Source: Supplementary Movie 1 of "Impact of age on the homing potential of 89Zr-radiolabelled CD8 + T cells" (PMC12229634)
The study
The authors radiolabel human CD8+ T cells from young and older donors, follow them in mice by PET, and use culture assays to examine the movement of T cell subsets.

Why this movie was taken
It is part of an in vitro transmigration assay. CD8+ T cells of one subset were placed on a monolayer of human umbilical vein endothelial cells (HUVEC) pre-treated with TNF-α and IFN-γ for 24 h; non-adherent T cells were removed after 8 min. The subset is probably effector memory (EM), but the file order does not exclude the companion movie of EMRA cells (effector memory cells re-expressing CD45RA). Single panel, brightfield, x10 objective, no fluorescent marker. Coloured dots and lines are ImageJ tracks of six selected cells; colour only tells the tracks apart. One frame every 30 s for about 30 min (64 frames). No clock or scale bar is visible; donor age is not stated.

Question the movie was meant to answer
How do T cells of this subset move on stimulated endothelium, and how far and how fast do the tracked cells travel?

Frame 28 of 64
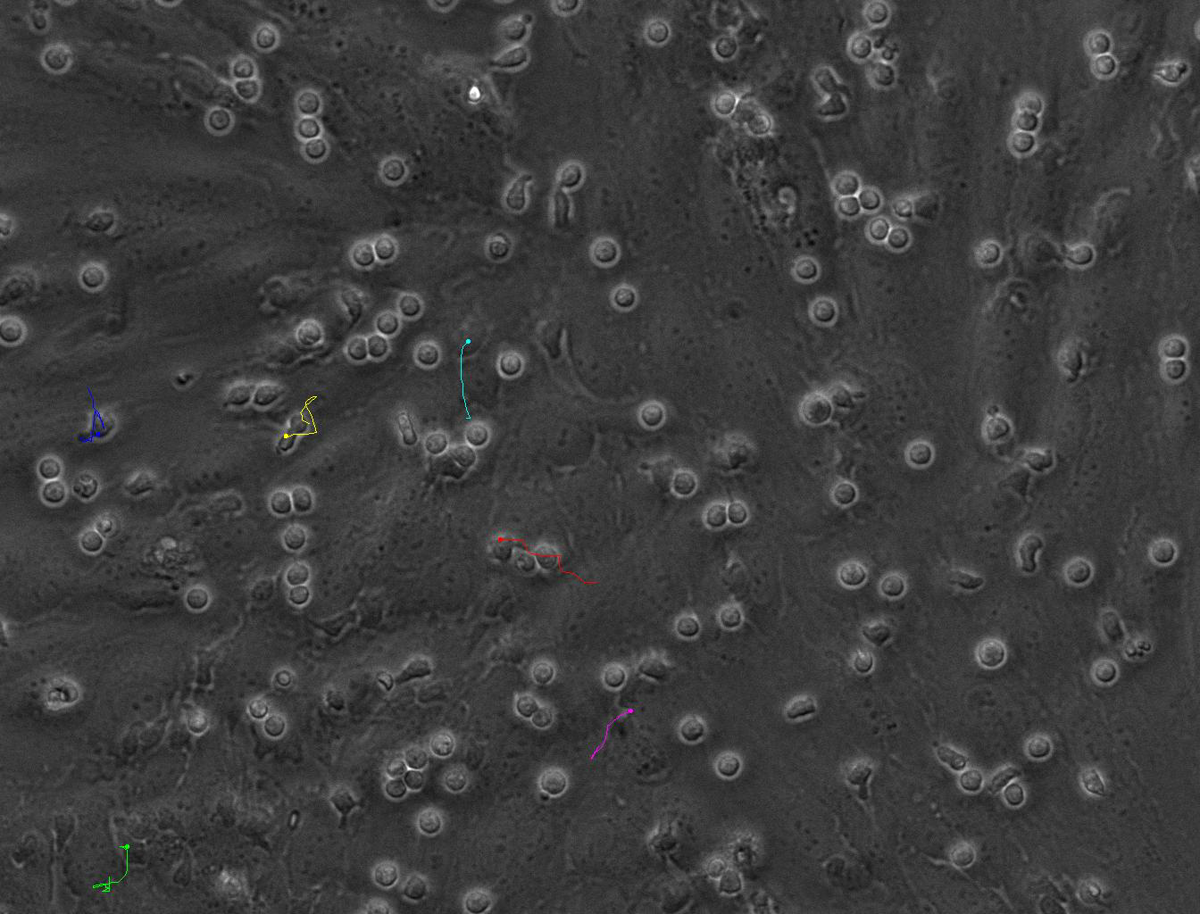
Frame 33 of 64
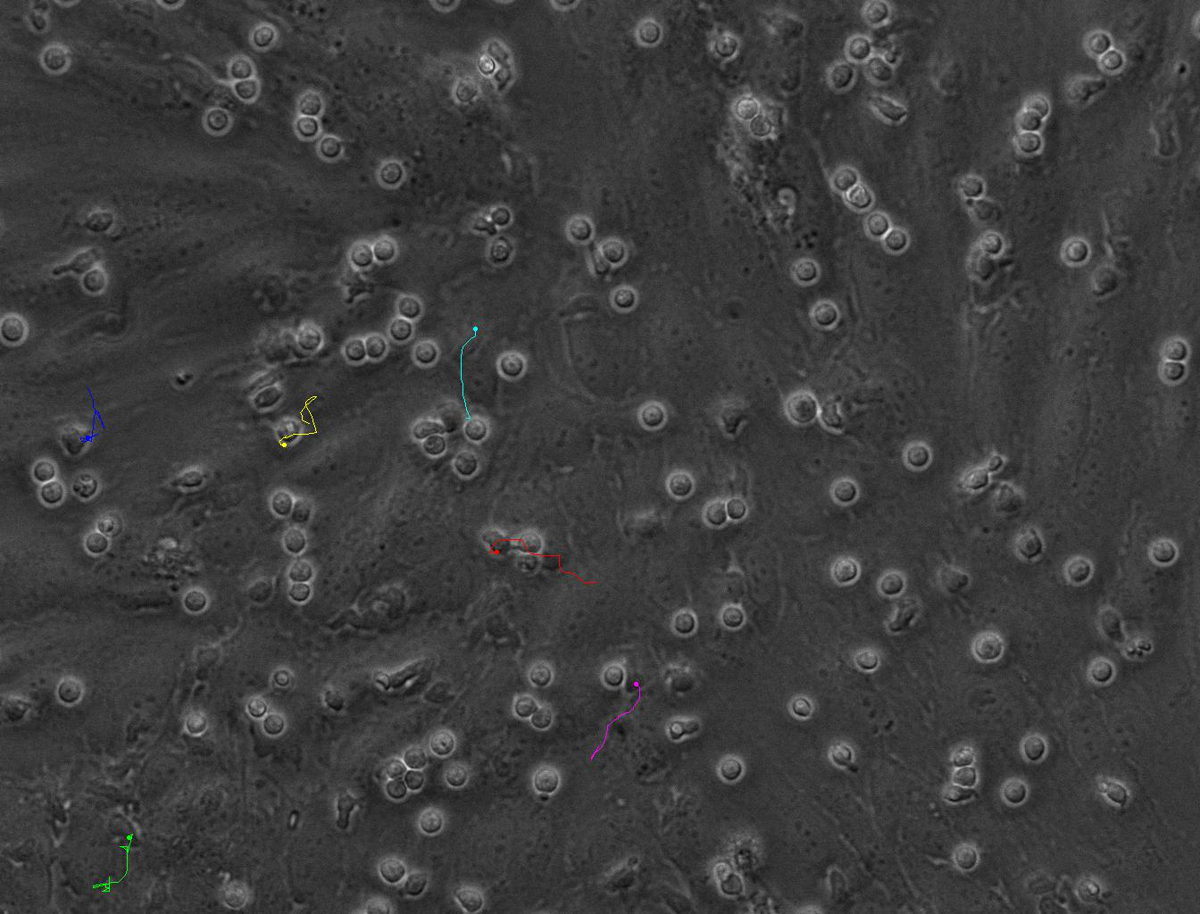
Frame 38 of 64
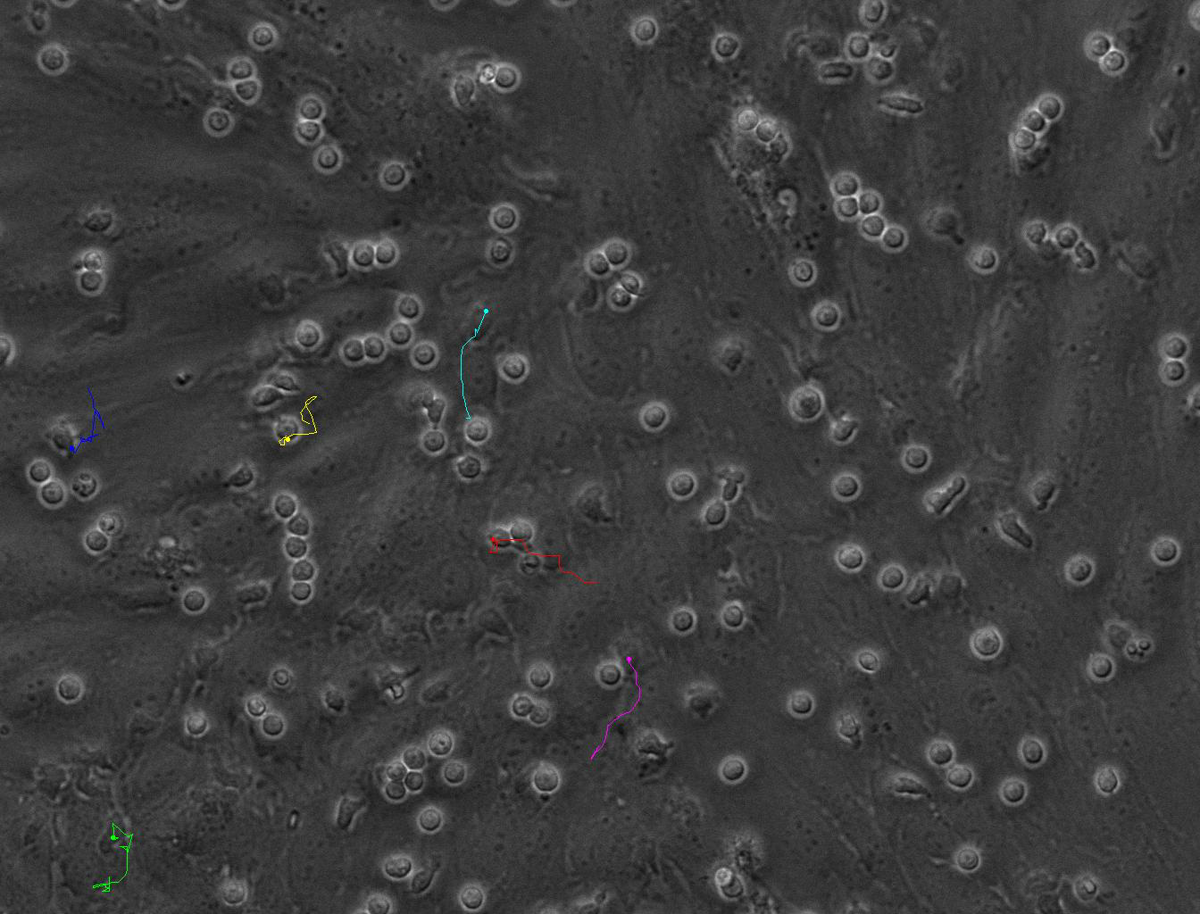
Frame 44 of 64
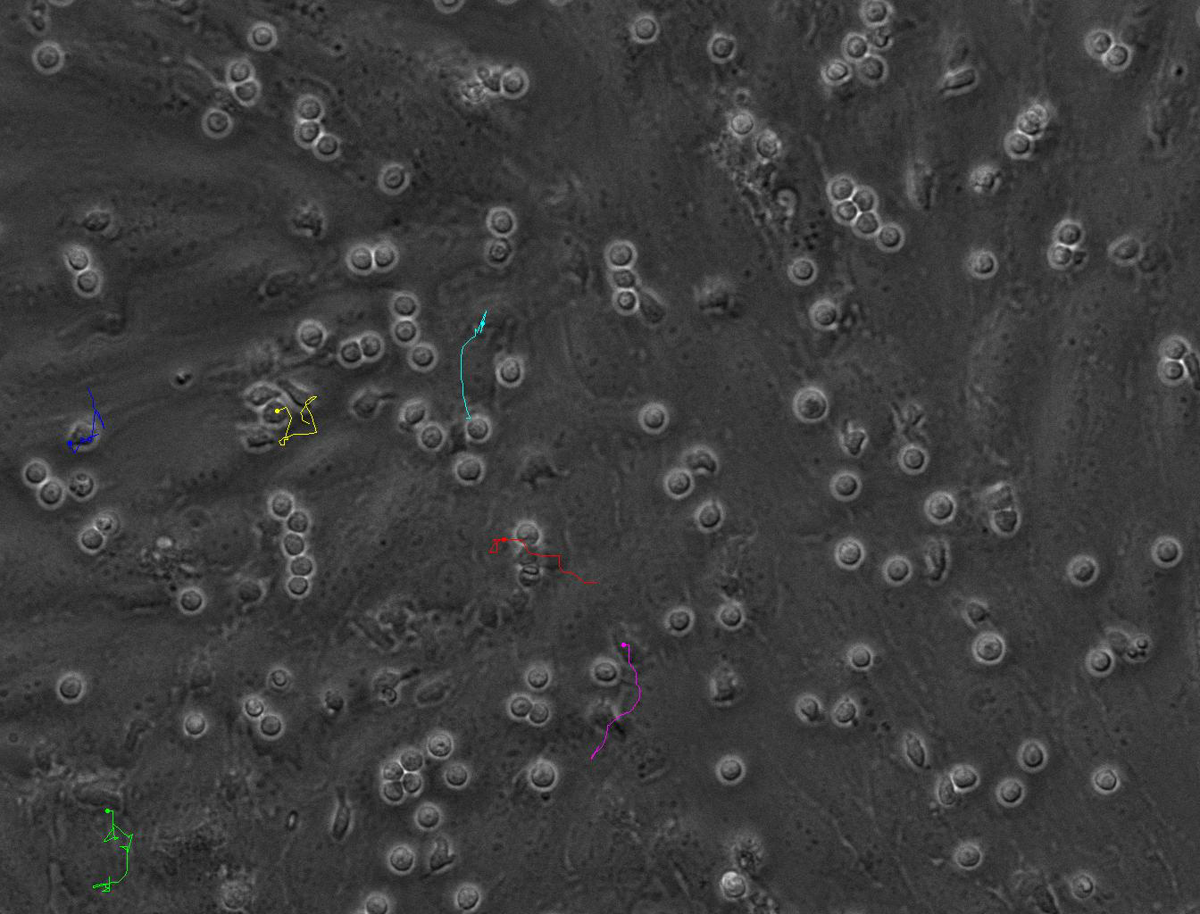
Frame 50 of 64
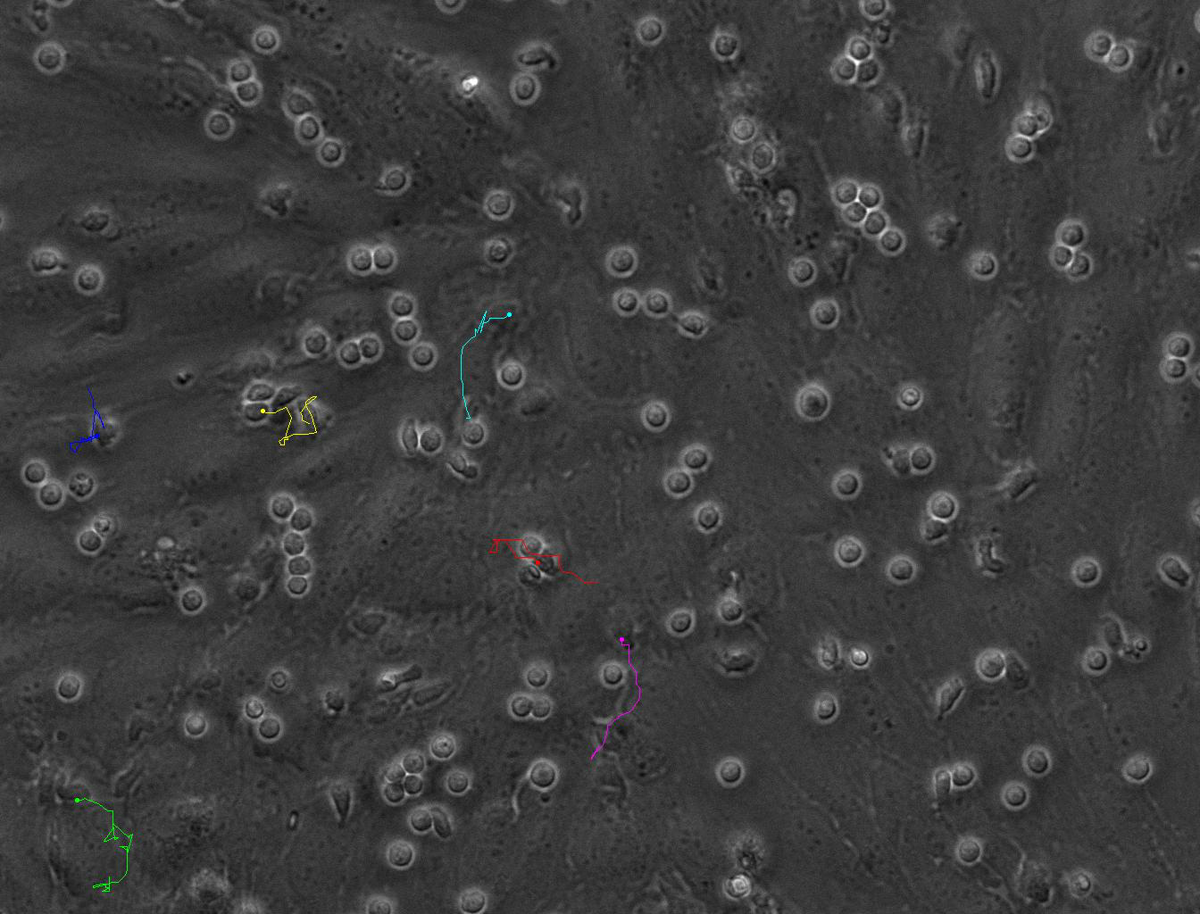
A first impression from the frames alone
One halo-free cell dims in steps and ends as a web of faint lines. Seen: the wedge that separated from the fan appears as a dark, halo-free disc by frame 35, creeps toward the upper centre through frames 38-50, becomes fainter by 51-55, and from about 56 only faint branching lines spread over several cell diameters remain at its expected position. No clear halo returns by frame 64. Inference: this may be a longer sub-endothelial sequence than the outline cell in the notes, with the lines being wrinkles in endothelium lifted by a cell or its processes. Extreme apical spreading or endothelial ruffling is possible. Identity at frames 46-49, where it is more compact, is probable only.

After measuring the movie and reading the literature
One T cell slips beneath the endothelium
A human T cell crawls over a blood-vessel cell layer, briefly rounds up, loses its bright rim within about a minute, and then moves on as a faint dark body among moving lines, most likely because it has gone underneath the layer.

T cells leaving blood first crawl on the endothelium, then squeeze through it and crawl beneath it. In phase-type images, cells above carry a bright halo; once beneath, they turn dark and flat. The question was whether one cell here does so, and whether its web of faint lines is real. No label or depth information exists, so crossing is inferred, not shown.

The sequence is real and belongs to one cell. It was followed by hand in every frame and automatically through frames 41-56. The first description needs four corrections. The grey wedge of frames 29-32 is another cell. Dimming is not stepwise: the flat cell of frames 33-44 keeps a bright margin, becomes compact and haloed at 46-48, then loses its halo in about three frames (bright pixels 350 to 1). Lines start at about 50-53. And a dark body stays visible inside them.

The lines are new: ridge coverage in a halo-masked box rises from 1.1% to 4.8%, a change exceeded by 1 of 120 random boxes. One end spot was there before, and a cruder ring measure saw no change. Focus is not the cause: 7 of 7 resting cells keep their halo.

Most likely (about 80%) the cell crawled on top until about frame 48, crossed at 49-50, and crawled beneath for the last 7 min. A protocol paper on human cytotoxic T cells and HUVEC scores crossing by this lasting bright-to-dark change. It also warns that flat cells on top can look dark and turn bright again, as this cell does before frame 48. So a subendothelial stretch from frame 28 is not supported; a shorter one from frame 50 is. Spreading on top remains possible, because the movie ends before reversal can be ruled out and bright area rises a little at frames 60-63. Slow, flattened crawling beneath endothelium is also published.

The pattern is not unique. An automatic search and viewing by eye gave one more haloed cell that goes dark among lines in this movie (1136,181; frames 15-32) and one in the companion movie (718,106; frames 53-64). Three cells, picked unblinded, give no rate and no comparison of subsets.

Whether the lines are endothelial fibres pushed aside or T cell processes is untested. The source paper reports only distance and speed. By file order and track length this movie is probably the EMRA one. This is a good example of ordinary diapedesis, not a new behaviour.

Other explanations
(a) Extreme apical spreading without crossing, about 15%. FOR: the protocol paper warns that flat, untransmigrated cells look unevenly dark and can turn bright again. This cell does that between frames 33 and 48, so the early disc should not be read as subendothelial. AGAINST for 50-64: halo loss is abrupt, starts from a compact cell and no clear halo returns. Reversal could not be tested fully: the automatic track ends at frame 56, and the two automatic 'returns' (one per movie) are momentary dips in cells that are never lastingly dark. 
(b) Cell detaches and unrelated ruffling follows, about 3%. AGAINST: the dark body moves from (703,275) to (672,252) in frames 50-59. 
(c) Two cells confused, about 1%. AGAINST: hand and automatic tracks agree through 46-53. 
(d) Focus, drift or pre-existing texture, about 1%. 
(e) Lines being T cell processes and not endothelium: a variant of the best explanation, not excluded.

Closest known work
Nearest: PMC9254146 (opened; passages): human cytotoxic T cells on TNF-activated HUVEC in phase contrast. Same: bright-to-dark change on crossing, lasting dark appearance beneath, the flat-dark-then-bright false positive, and spreading followed by rounding in transcellular crossing. Differs: flow; the passages do not describe moving lines. 
PMC5810271 (opened; passages): T cells pass from luminal crawling through crossing to flat, slower subendothelial crawling between endothelial focal adhesions. Differs: DIC and interference reflection. 
PMC8167051 (opened; passages): neutrophils under TNF-treated HUVEC deform strongly around focal adhesions. Differs: cell type and TIRF. 
PMC5321563 (opened): lymphocytes crawl inside IFN-gamma-treated liver endothelium, less often in HUVEC. 
PMC8039384 (opened): review; passages do not describe such lines. 
Left as new: at most the visible line web itself, unexplained.

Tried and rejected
Strict ridge threshold: near zero everywhere, uninformative; replaced by a lower threshold with random boxes. Ring residual: no change. 'Quiet box': contained passing cells, no control. Fixed-point neighbour halos: two of three cells moved; replaced by 7 tracked resting cells. Connected-component shape: merged with halos. First halo-loss search found 0 events and missed the target, so its zero is void; the looser version finds the target but one of its main-movie detections, (56,862) frame 59, was not viewed. Speeds stay in pixels because no scale is given.

